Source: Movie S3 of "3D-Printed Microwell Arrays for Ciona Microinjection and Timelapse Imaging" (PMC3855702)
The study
The authors design 3D-printed molds that cast grids of egg-sized wells in agarose, and test them for holding eggs of the ascidian Ciona (about 140 µm in diameter) during microinjection and for timelapse imaging.

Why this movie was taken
It is a test of the wells for timelapse imaging. Fertilized, dechorionated Ciona eggs were loaded into wells cast in 1% agarose in artificial seawater with the first mold, whose posts were designed 200 µm wide and 150 µm tall. The movie starts at the fertilized egg stage. One field with four specimens, each in its own well, is seen from the top of an open dish with a 10x 0.3 NA objective, differential interference contrast and a colour camera. No fluorescent marker, mutation or drug treatment is described. Images were collected every 15 s, but the interval between movie frames is not stated and frames appear to be repeated. No clock or scale bar is visible in the frames supplied. Ciona intestinalis is likely, but the timelapse methods say only Ciona.

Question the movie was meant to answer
What happens to the shape and position of each specimen over time in these wells?

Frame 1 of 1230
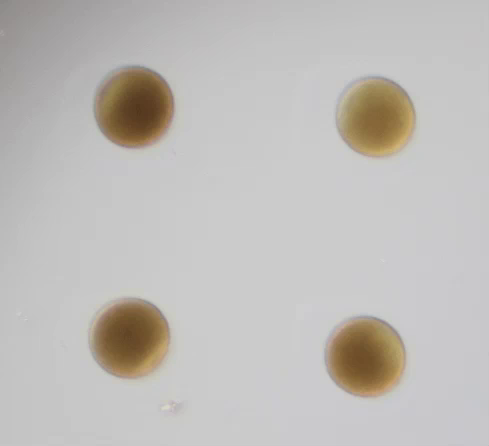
Each well holds one fertilized Ciona egg, a single large cell packed with yolk and stripped of its chorion and follicle cells, so only its plasma membrane and actin-rich cortex hold its shape. From other work, fertilization triggers a calcium wave and an actomyosin contraction of the cortex that carries the mitochondria-rich myoplasm and maternal mRNAs toward the vegetal pole. Microtubules and the sperm aster then shift much of this material to the future posterior. Cleavage follows a nearly invariant, bilaterally symmetric pattern, the first division usually coming about an hour after fertilization and separating left from right. Gastrulation and tail formation come later. The movie tests whether naked embryos can go through such shape changes while their wells keep them in place and apart; dechorionated embryos are sticky and easily damaged.

All four are still undivided: each outline is smooth and nearly circular, with no furrow and no obvious contraction bulge. Their cytoplasm is already uneven, with a dense, light-absorbing mass beside a paler margin in three eggs, while the upper right egg looks paler throughout. This probably reflects yolk and yolk-poor cytoplasm seen from different angles, but without a marker I cannot assign the myoplasm or egg axes.

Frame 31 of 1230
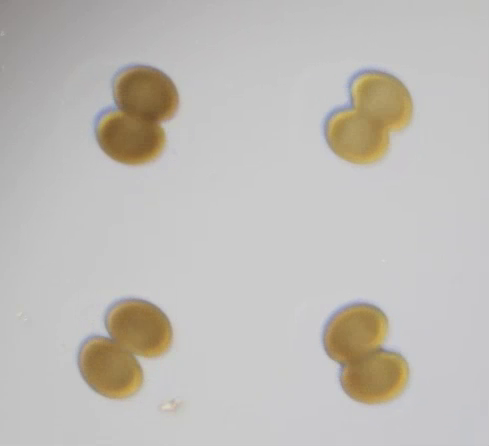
All four eggs have gone through first mitosis and are in first cleavage, almost in step, as expected if they were fertilized together. Before any furrow formed, each egg cleared two paler zones in its cytoplasm, with denser material left between and beside them. These are probably the growing anaphase asters, whose microtubules push yolk outward, though no spindle or chromosomes are resolved. The eggs stayed round through most of the interval, then lengthened slightly and flattened at the equator. The furrow cut in quickly at the end, as expected when asters and midzone activate RhoA and an actomyosin ring constricts.

The two daughters are nearly equal and still broadly joined in most embryos; the lower left one is pinched deepest. Equal size fits a left-right division, but without a marker the body axis is unproven. Without a chorion, each embryo stretches by about a quarter and turns or shifts slightly, yet stays in place.

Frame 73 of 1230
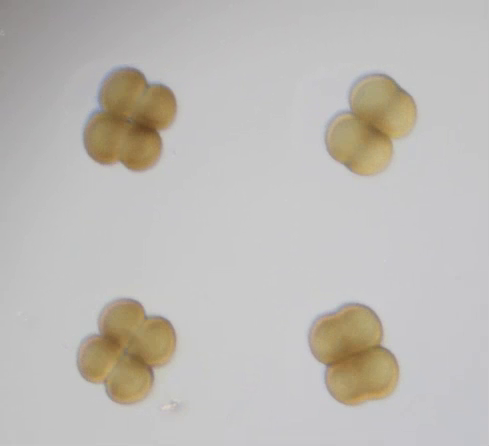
All four embryos have completed first cleavage, passed through another cell cycle and entered second cleavage. The first furrow closed early, and the oval sisters then rounded into near-spheres joined across a small contact, where they stayed for most of the interval. This probably reflects cortical tension outweighing adhesion, with no chorion to press the cells together. The dark region at the contact could be displaced yolk or simply two spheres overlapping in depth.

Each sister then lengthened roughly parallel to its contact and began to pinch at right angles to the first division, while the pair flattened together. Spindles, unseen here, presumably set this orientation. In normal ascidian development, this cut separates anterior from posterior, but these axes remain unmarked. Both sisters divide in step, as expected from a shared maternal clock. The left embryos are deeply cleft into four similar-sized cells, while the right ones show only shallow notches, a small lag. All remain in their wells, still turning slightly.

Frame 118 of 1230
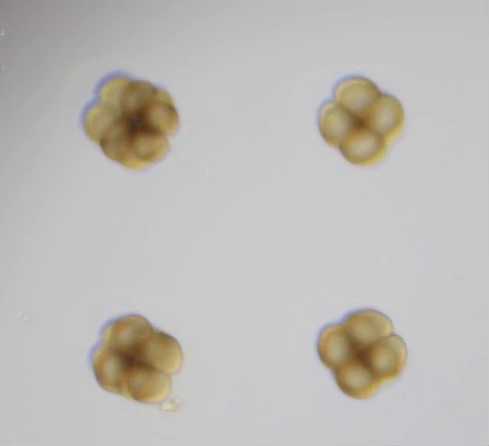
The embryos have finished second cleavage, pulled their four cells together and entered third cleavage. Just after cytokinesis the sisters rounded into near-spheres, touching only at their flanks around an open central gap. Over the following interphase their contacts widened, the gap closed and the outline became more compact. Probably cortical tension relaxed after mitosis and adhesion, perhaps cadherin-based, spread along the contacts; without a chorion, the cells must do this themselves. The darkening along the contacts probably reflects thicker, overlapping yolky cytoplasm.

Third cleavage comes late and quickly. The upper left embryo now shows more than four cells in two offset, overlapping layers, consistent with the eight-cell stage. The others show extra lobes or pale edges beneath the upper cells, suggesting division along the line of sight, though cells hidden below prevent a full count. In normal ascidians this cut separates animal from vegetal tiers, but here the poles remain unmarked. Each embryo stays in its well.

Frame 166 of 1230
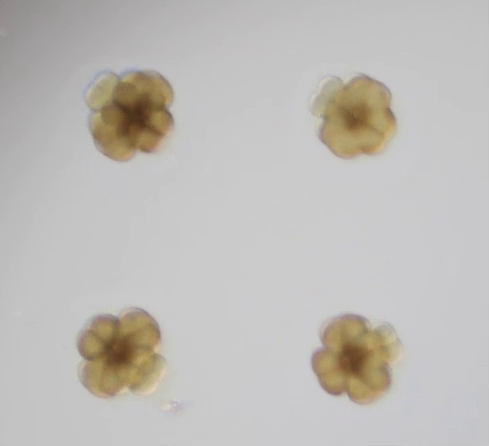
The embryos have finished third cleavage, spent an interphase as compact eight-cell-like clusters, and are now in fourth cleavage, heading toward 16 cells. After the third division two offset tiers showed, supporting the earlier reading. The cells then flattened together until the grooves almost vanished and the outline became nearly smooth, and stayed so for most of the interval; a focus change may exaggerate this slightly. Probably low interphase tension let adhesion spread the contacts.

Release is abrupt within an embryo but not simultaneous between them: the upper left bulges first and the upper right about six frames later. In the upper left and lower right, a pale pair of cells swells out on one side while the other visible cells are still smooth, and deep notches then spread around the outline. Mitotic entry would do this by stiffening the cortex and shrinking contacts; in ascidian embryos, cell stiffness rises sharply at division and falls back in interphase (PMC7966737). The lower left embryo shows paired, smaller lobes where single cells lay, so division is under way, but overlap prevents a count.

The pale cells that protrude on one side of every embryo may be posterior vegetal cells, which inherit yolk-poor myoplasm, but depth and focus could also lighten them. All stay in their wells; the lower left shifts by about a fifth of its diameter.

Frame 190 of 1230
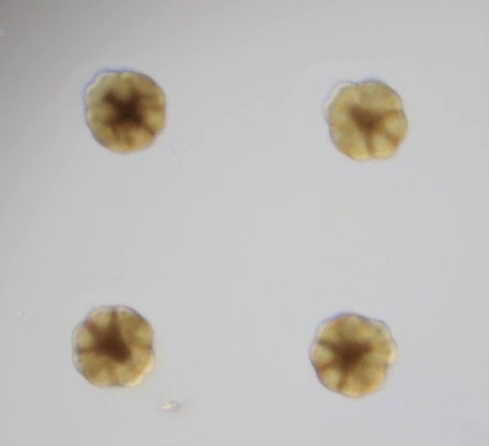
The embryos have finished fourth cleavage and are compacting in the following interphase, probably at the 16-cell stage, though hidden cells prevent a count. Paired sister lobes first persist in the lower left embryo, and then contacts zip outward until only shallow scallops remain. The left embryos smooth first, while the upper right stays deeply notched longer before catching up, so the small lag continues.

Each cell becomes a wedge with a paler outer zone, probably yolk-poor cytoplasm around the nucleus and centrosomes, and the embryo's centre darkens into a star whose arms follow the contacts. Yolk displaced inward and greater thickness could both contribute. Wider contacts matter: in ascidians, the area a cell exposes to FGF-producing neighbours helps set its fate, with neural induction following by the 32-cell stage.

The pale protruding cells are largely drawn in, remaining clearest in the upper right, so thinness probably explained part of their paleness. All four embryos stay in their wells.

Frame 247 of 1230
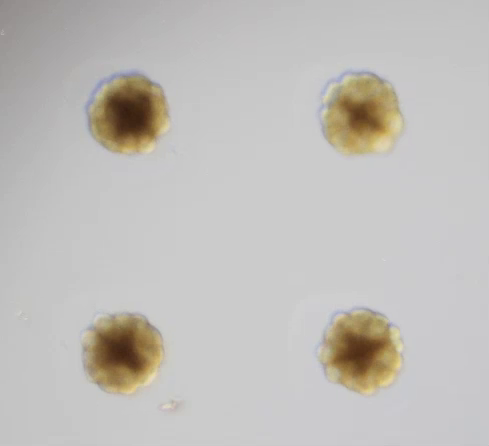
The embryos have passed through fifth cleavage and are compacting again, probably near the 32-cell stage, though hidden cells prevent a count. They stayed smooth, wedge-celled clusters for roughly half the interval. Then cells rounded up, the embryos widened by about a tenth, and many smaller lobes replaced the broad wedges before contacts tightened and the outlines shrank back.

Division looks staggered within an embryo: in the lower left, two pale neighbours bulge out while the other visible cells remain wedged, and the smaller lobes appear afterward. In ascidians, vegetal cells divide before animal cells in this cycle, driven by β-catenin, which could explain the stagger. Small round cells that stick out late in three embryos may include products of the unequal posterior division, but this is a guess.

The dark centre, now broader and darker in most embryos, sits inside a rim of small pale cells, probably because yolk-rich cells overlap in depth. All four embryos remain in their wells.

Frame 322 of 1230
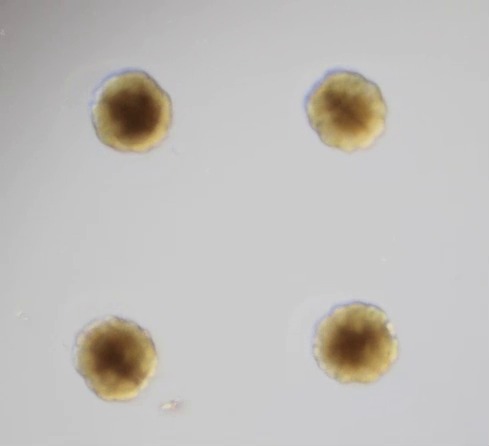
The embryos have compacted, gone through another round of cleavage, probably the sixth, and are compacting again, perhaps near the 64-cell stage, though hidden cells rule out a count. Early on their outlines became almost smooth as contacts widened. Then rim cells rounded into distinct lobes, and the dark centre of the lower right embryo briefly broke into paler patches, probably as upper cells rounded and their yolk shifted. Finer scallops followed. The upper right embryo was still nearly smooth when the other three were lobed, so its lag persists.

Each embryo ends about as wide as before, as expected when cleavage divides the egg's volume without growth. A notch with small protruding cells opens on one side of the lower right embryo and mostly closes; this probably reflects local late division. In normal ascidians, many cells are fate-restricted by this stage and gastrulation starts around 110 cells, but no invagination is visible yet. The embryos, especially the upper right, shift within their wells but stay separate.

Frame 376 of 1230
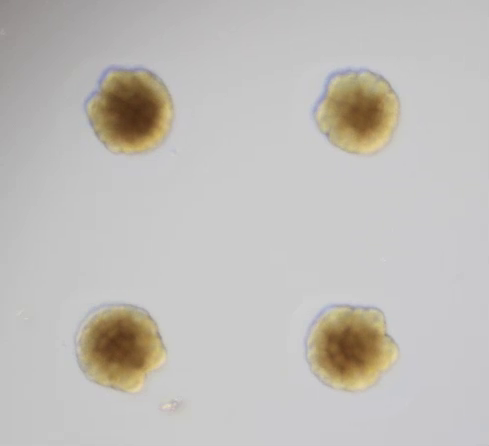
The embryos have compacted once more and then entered another round of division, probably the seventh, which would take them from about 64 cells toward the 110-cell stage; overlap still prevents a count. For the first half of the interval their outlines smoothed as contacts spread. Then pale cells began to swell on one side, and the lobes deepened quickly near the end, as mitotic rounding would do. In the lower embryos the dark centre broke into a finer mosaic, consistent with smaller upper cells rounding up.

The bulging is now strikingly one-sided. Three embryos carry two similar pale lobes flanking a notch while the rest of the outline stays only finely scalloped; the upper right joins late, with a broader bulge. The paired lobes probably mirror each other across the midline and may be posterior cells dividing on a different schedule from their neighbours. Early vegetal shape change before gastrulation is an alternative, but no inward movement of cells is visible. All four remain in their wells, shifting slightly.

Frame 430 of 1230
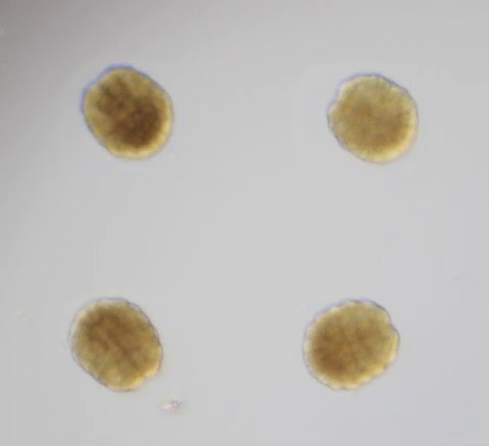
The embryos have drawn in their paired lobes, compacted, and then spread into broader, slightly oval bodies, probably entering gastrulation. The lobes went first, within the early part of the interval and last in the lower right embryo. That transient bulging favours mitotic rounding, as suggested earlier, over lasting vegetal shape change.

The spreading is slower: each embryo widens by roughly 5–10% while its dark centre pales, most evenly in the upper right. With no growth expected, this suggests flattening along the line of sight, though rotation or lighting could contribute. In other ascidian work, vegetal endoderm cells constrict their apices through actomyosin and then shorten, flattening the embryo before it cups inward; no blastopore is resolvable here.

The left embryos now show lengthwise streaks, sharpest in the lower left, where they run toward the former notch. These are probably cell rows or boundaries beside the midline, supporting bilateral pairing of the lobes. The upper right embryo drifts by about a fifth of its diameter, but all remain separate.

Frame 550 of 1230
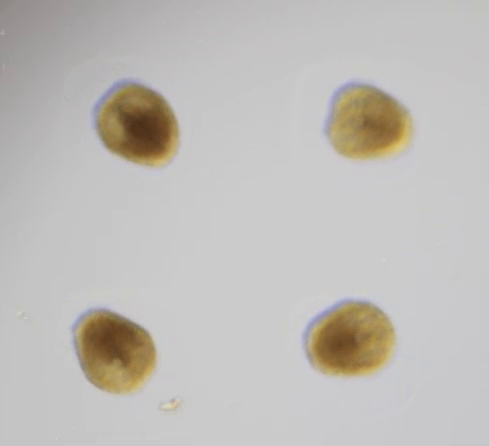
The embryos are probably passing through gastrulation toward the neurula stage, trading a round, flattened form for a smaller, tapered one. The rim first loses its scallops and each outline rounds up. The broad, oval spread I read as gastrulation flattening was therefore transient, and mitotic rounding may have contributed. Around mid-interval a curved boundary then appears inside the lower left and right embryos, separating a dense mass from a paler region. It may be the lip of the blastopore or the edge of folded-in endoderm, but no opening is resolved.

By the end each body is narrower and lopsided, clearest in the upper right, with the dense mass toward its narrower end. In ascidians, yolky endoderm moves inside while mesoderm involutes and epidermis spreads over them, which would explain both the gathered dark mass and the smooth surface, though defocus exaggerates the smoothness. In the lower embryos the dark mass lies opposite the former notch, which would fit anterior endoderm if the notch was posterior; tilting could mimic this. All four remain separate.

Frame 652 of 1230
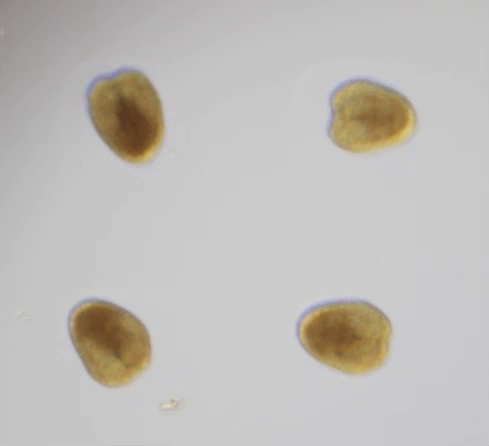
The embryos are probably moving from late gastrula into neurula stages, lengthening along one axis and making their bilateral symmetry plain. The upper pair develop a persistent notch at the broad, pale end early in the interval, and a shallower one appears later in the lower right; the lower left shows no clear notch. Two pale lobes flank the cleft, probably posterior flanks with future tail muscle on each side of the midline. Unlike the earlier mitotic lobes, these last, so they probably reflect lasting tissue rearrangement.

Inside the upper left embryo, the dense mass narrows from a broad patch into a wedge pointing toward the notch. This fits yolky endoderm, widest in the future trunk and tapering toward the tail. In ascidians, mesoderm and neural cells converge on the midline at this stage while the neural plate begins to fold. Those movements could narrow the body, but no neural folds or notochord are resolved. The upper left embryo also swings its long axis by about 25–30° as it lengthens, but all four still remain separate.

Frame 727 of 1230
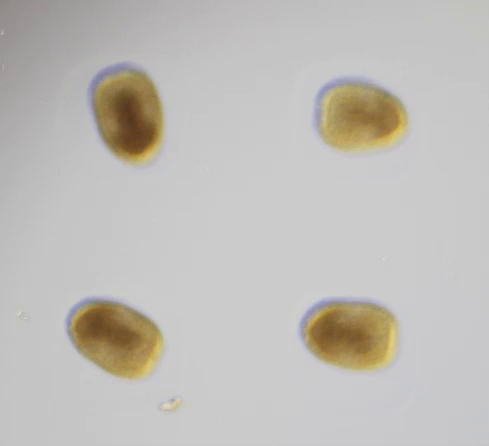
The embryos are probably progressing through neurulation, closing their posterior cleft and becoming smoother, slightly slimmer ovals. The notch fills first in the upper left embryo, then in the lower right, and last in the upper right, where it fades only near the end. Each posterior end is left blunt, almost squared. The notch was therefore less persistent than I suggested, though its slow closure still fits tissue rearrangement. In *Ciona*, the blastopore closes and the neural tube then zips forward from the posterior end as epidermis joins over it; either could seal a midline cleft, but no neural folds are resolved, and softer focus may hide a remnant.

In the left embryos, the dense mass becomes a midline band, broad anteriorly and flanked by paler tissue. This probably reflects yolky trunk endoderm narrowing toward the tail between future muscle, while unseen notochord cells begin intercalating. No tail has separated from the trunk yet. The lower left embryo shifts its long axis, but all remain apart.

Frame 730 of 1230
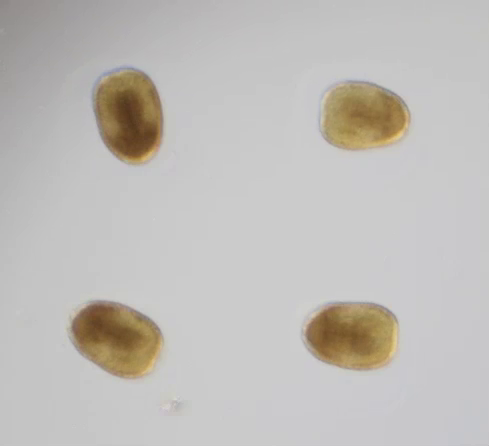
The embryos have not visibly changed in shape, size or position over these few frames; a focus adjustment accounts for the abrupt sharpening, so the stage is still probably neurula.

The clearer view does test the last note. The posterior ends remain blunt with no deep cleft, which supports real closure of the notch rather than a remnant lost to blur, although the lower left embryo keeps a slight angle there and a groove facing away from this focal plane could be missed. A thin, pale layer now stands out around the dense anterior mass, clearest in the lower right embryo. It is probably epidermis covering yolky endoderm, as expected once gastrulation has internalized the endoderm. The upper left embryo's midline band also stays distinct between paler flanks, so it is internal tissue organization rather than blur. Its position fits axial tissue between future tail muscles, but individual notochord or neural cells are still unresolved.

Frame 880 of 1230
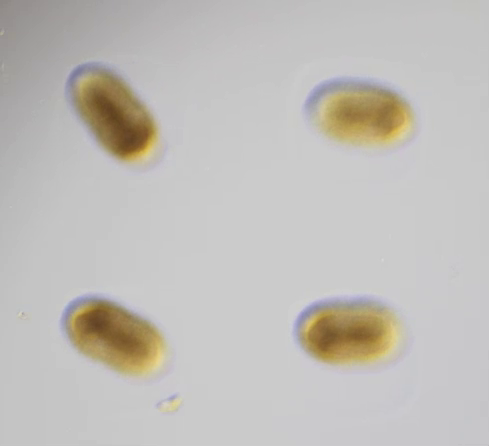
The embryos are converging and extending, probably passing from late neurula toward initial tailbud. Each body becomes longer and clearly narrower, most strongly in the left pair, and the squared posterior ends round off early while the sides become nearly parallel. In *Ciona*, this elongation comes largely from notochord cells crawling between one another toward a single file, with neighbouring tissues narrowing too; zippering may also still be closing the neural tube. Neither process is resolved, and softening focus blurs the late outlines.

Inside the upper left embryo, the dense mass gathers into a compact anterior clump with a long midline band behind it, and the lower right develops a similar waisted pattern. This probably separates trunk endoderm from axial tissue of the future tail, flanked by paler prospective muscle. No external constriction yet divides trunk from tail, and no tail bends.

The upper left embryo swings about 25°, mostly late. With muscle contraction unlikely this early, elongation against the well or passive drift may explain it. All remain separate.

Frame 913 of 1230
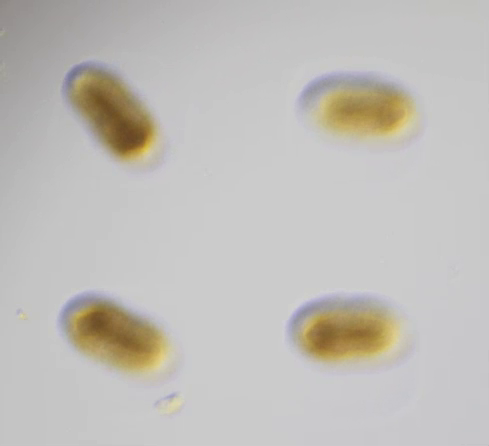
The embryos are still extending slowly, probably at the late neurula to initial tailbud transition, with only a small change in this short interval. In the right-hand pair, the dense inner tissue becomes slightly slimmer while keeping about the same length. This fits continued narrowing toward the midline, perhaps as unseen notochord cells intercalate. Softening focus widens the pale margins, so the apparent growth in total length cannot be trusted.

The lower right embryo gives the best hint of regional change: its flank dips faintly just behind the dense anterior clump, where trunk endoderm probably gives way to the axial and muscle tissue of the future tail. This may be the start of the trunk–tail constriction, but it is too shallow to call. No tail bends. The upper left embryo's earlier swing has stopped, which favours an intermittent shift in its well over steady rotation.

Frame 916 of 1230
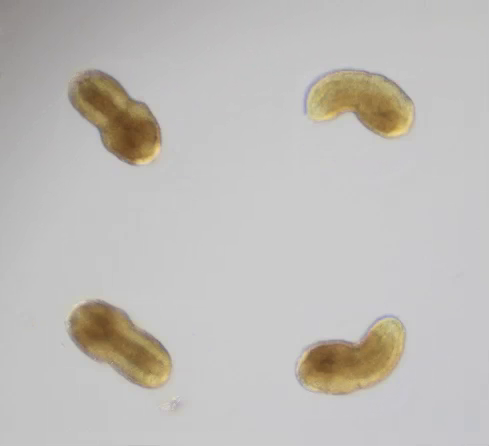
The embryos are now at early tailbud, with a broad trunk separated from a narrower, bending tail. They did not reach this form on screen: the change falls between neighbouring frames, just as focus is restored. Blur cannot account for it. The soft outlines just before were straight-sided, and the left pair were about 10–15% wider behind the trunk than these same shapes would look if equally defocused. The lower right embryo's centre also jumps by about a third of an egg diameter while the field itself stays put. The recording was therefore probably interrupted, and rolling of at least the right pair may add to the change. The skipped step would be initial tailbud, when *Ciona* already has an hourglass waist in dorsal view (PMC8718802), so a late-neurula reading of the straight bodies still fits.

The left pair are waisted on both flanks, with a dense midline band running down a paler tail, probably axial tissue between muscle. They seem to be seen along the dorsal–ventral axis. The right pair curve sharply with a one-sided notch, as in side view, so the concave side is probably ventral. In other *Ciona* work, actomyosin enriched on the notochord's ventral side helps bend the tail at this stage, before muscles twitch. Notochord cells remain unresolved. All four stay separate.

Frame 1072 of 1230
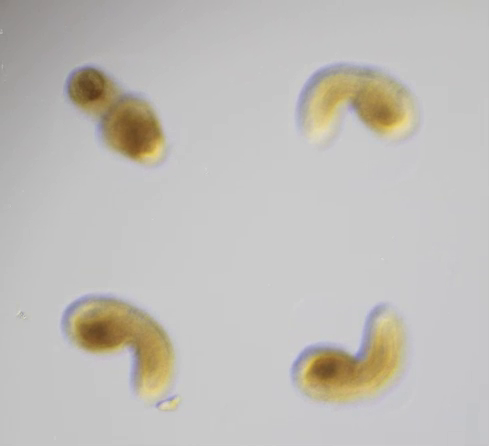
The embryos are lengthening and curling their tails, probably moving from early to mid-tailbud. In the right pair, the tail grows longer and the notch between tail and trunk deepens into a sharp angle. Over the later part of the interval each gains about a tenth in length along its midline, yet its end-to-end span hardly changes, so the growth goes into the curl. In *Ciona* the notochord drives this: once its cells form a single file, they elongate along the axis, while ventral notochord tension helps bend the tail. The bending is gradual, with no visible twitch, which favours tissue forces over muscle contraction.

The lower left embryo keeps a two-sided waist into the middle of the interval, then shows a one-sided notch within a few tens of frames, so it has probably rolled from dorsoventral to side view. A curling tail would make lying flat unstable. The upper left embryo instead appears as two balls; its tail is probably bent along the line of sight, so the round dark end is tissue seen nearly end-on rather than a shortened tail.

Dense material is compact in the trunk, presumably yolky endoderm and overlying tissue, while side-view tails are paler. Softening focus hides individual notochord cells. All four remain in their wells.

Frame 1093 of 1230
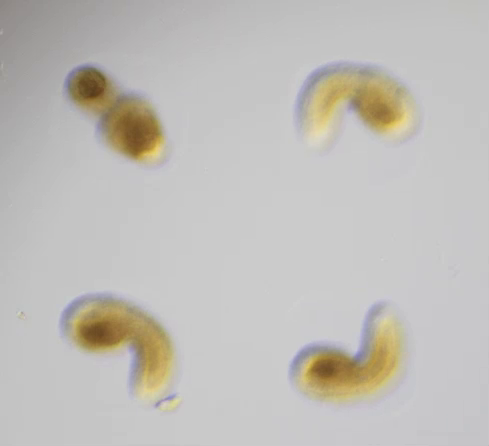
The embryos hold their mid-tailbud form, with no clear change in trunk shape, tail bend or position over this short interval. Tail tips appear to reach very slightly farther in the right pair, as continued notochord elongation would produce, but softening focus also widens the outlines, so I would not count this as growth. The steady curvature, with no twitch in any embryo, fits a bend held by tissue tension and shape rather than by muscle contraction, although brief movements could fall between frames.

The lower right embryo keeps faint lengthwise lines that follow the curve of its tail. They probably mark boundaries between the axial core, with its notochord, and the surrounding muscle or epidermis, but no individual cells are resolved. The upper left embryo keeps its two-ball outline, so its tilted pose is stable for now, and its tail length still cannot be judged.

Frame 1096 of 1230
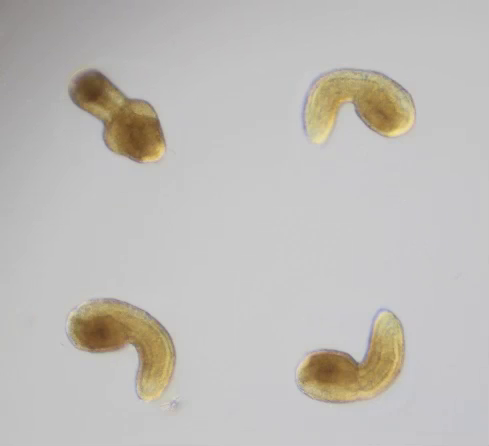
The embryos are still at mid-tailbud. The trunk shapes, tail bends and positions hold across these few frames, and refocusing rather than development sharpens the anatomy. The outlines tighten, but the tails measure no shorter along their midlines than in the soft frames, so blur had not been exaggerating their length and slow extension remains possible.

The lower right embryo now shows its tissue layout. Dense tissue, probably yolky endoderm, fills the trunk on the concave side and ends fairly sharply at the tail base, while paler tissue lines the convex side. This supports the concave side being ventral, with the pale layer probably including neural tissue and epidermis. Its tail carries a pale line along the convex edge, perhaps a neural tube boundary, and faint blocky outlines deeper in, which could be large muscle cells or the underlying notochord.

The upper left embryo's "two balls" resolve into a broad-shouldered trunk and a parallel-sided tail ending in a dark tip. This strengthens the view that its tail is bent along the line of sight, not shortened.

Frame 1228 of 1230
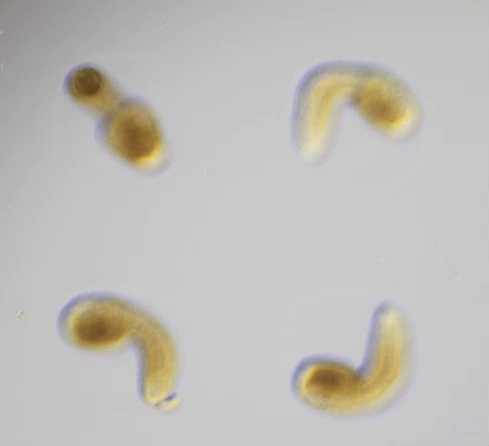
The embryos are still extending their tails at mid-tailbud. All three tails seen from the side lengthen together: along its midline, each of these embryos gains roughly 6–11% over about the first two thirds of the interval, a gain that remains when frames are compared at equal sharpness. Focus then softens too much to follow further growth. In *Ciona* at this stage, single-file notochord cells elongate along the axis, which probably drives this growth, though none are resolved here. The tails stay curled without a visible twitch. No pigmented sensory cell is evident in any trunk, as expected before late tailbud, when the otolith begins to darken (PMC8718802).

In the upper left embryo, the tail end sharpens into a small dark disc while its trunk blurs. Tip and trunk must therefore lie at different depths, strong support for a tail bent along the line of sight.

As the movie closes, all four embryos have gone from egg to tailbud as separate individuals, rolling and shifting but staying in their wells.

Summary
A naked Ciona egg builds its tailbud by dividing a fixed volume, then rearranging the resulting cells. No clock is visible, so times are frame numbers. The four eggs began first cleavage near frame 28, second near 73, third near 115 and fourth near 160–166. Cells rounded and notched the outline at division, then widened their contacts and compacted, probably as cortical tension and adhesion alternated. Further rounds followed near 222, 270–290 and 365, though overlap hid cell counts.

From about 430 to 550 the embryos lost their scallops and became tapered and lopsided, with dense tissue at one end. This is probably gastrulation, although no blastopore was resolved. By 913 they were elongated and still straight. At 916 trunk and bent tail are suddenly present; blur cannot explain the jump, so the recording was probably interrupted, hiding when tail bending began. The dense end at 550 faces the same way as the trunk at 1228 in all four, supporting its reading as anterior endoderm. Tails then lengthened and curled, probably through notochord elongation; notochord cells were never resolved.

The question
Each specimen changed from a sphere (frame 1) to a lobed cluster (190), a tapered oval (550), an elongated body (913) and a trunk with a bent tail (916 to 1228). All four stayed separate and in their own wells, but they did not stay still. Before 916 their centres wandered by up to about a quarter to two fifths of an egg diameter, most in the upper right embryo near 271. That is close to the 60 µm of slack a 140 µm egg would have in a well of the designed 200 µm width. The upper left turned about 27° between 550 and 652 and about 25° between 730 and 880, and the lower left about 24° between 652 and 727. The lower right's centre jumped by about a third of an egg diameter at 916, and the lower left probably rolled between about 970 and 1000.

The movie answers the question clearly for outline and retention in these four. It answers only partly for three-dimensional shape, orientation and rates, because of the single top view, focus changes, hidden cells, missing timing and the probable gap. Without controls, it cannot show whether the wells affected development.

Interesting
1. Paired lobes swelled on one side in three embryos near frame 376, with a broader bulge in the fourth, and withdrew before 430. In all four this is the side where pale cells protruded at fourth cleavage and where the tail later formed, so posterior cells dividing on a separate schedule are plausible. I am moderately sure of mitotic rounding, less sure of cell identity. Test with membrane and histone reporters plus a posterior lineage marker.

2. Tails curled without a chorion, clearly in three embryos and probably out of plane in the fourth, with no visible twitch. From 1000 to 1180 the right pair lengthened by over a fifth along the midline, but only 5–7% end to end. An intrinsic bend is likely, but the span was by then about the designed well width, so the walls could contribute. Test by comparing larger wells or open dishes, and by inhibiting myosin locally in the notochord.

3. The upper right embryo lagged the upper left by about 3 frames at second cleavage and 6–9 frames in the fourth to seventh rounds, yet by 1180 it was as long along its midline as the lower two. Timing differences may matter little later, but pose and unequal viewing make this tentative. Test by timing cell cycles and three-dimensional tail length in many embryos fertilized together at controlled temperature.

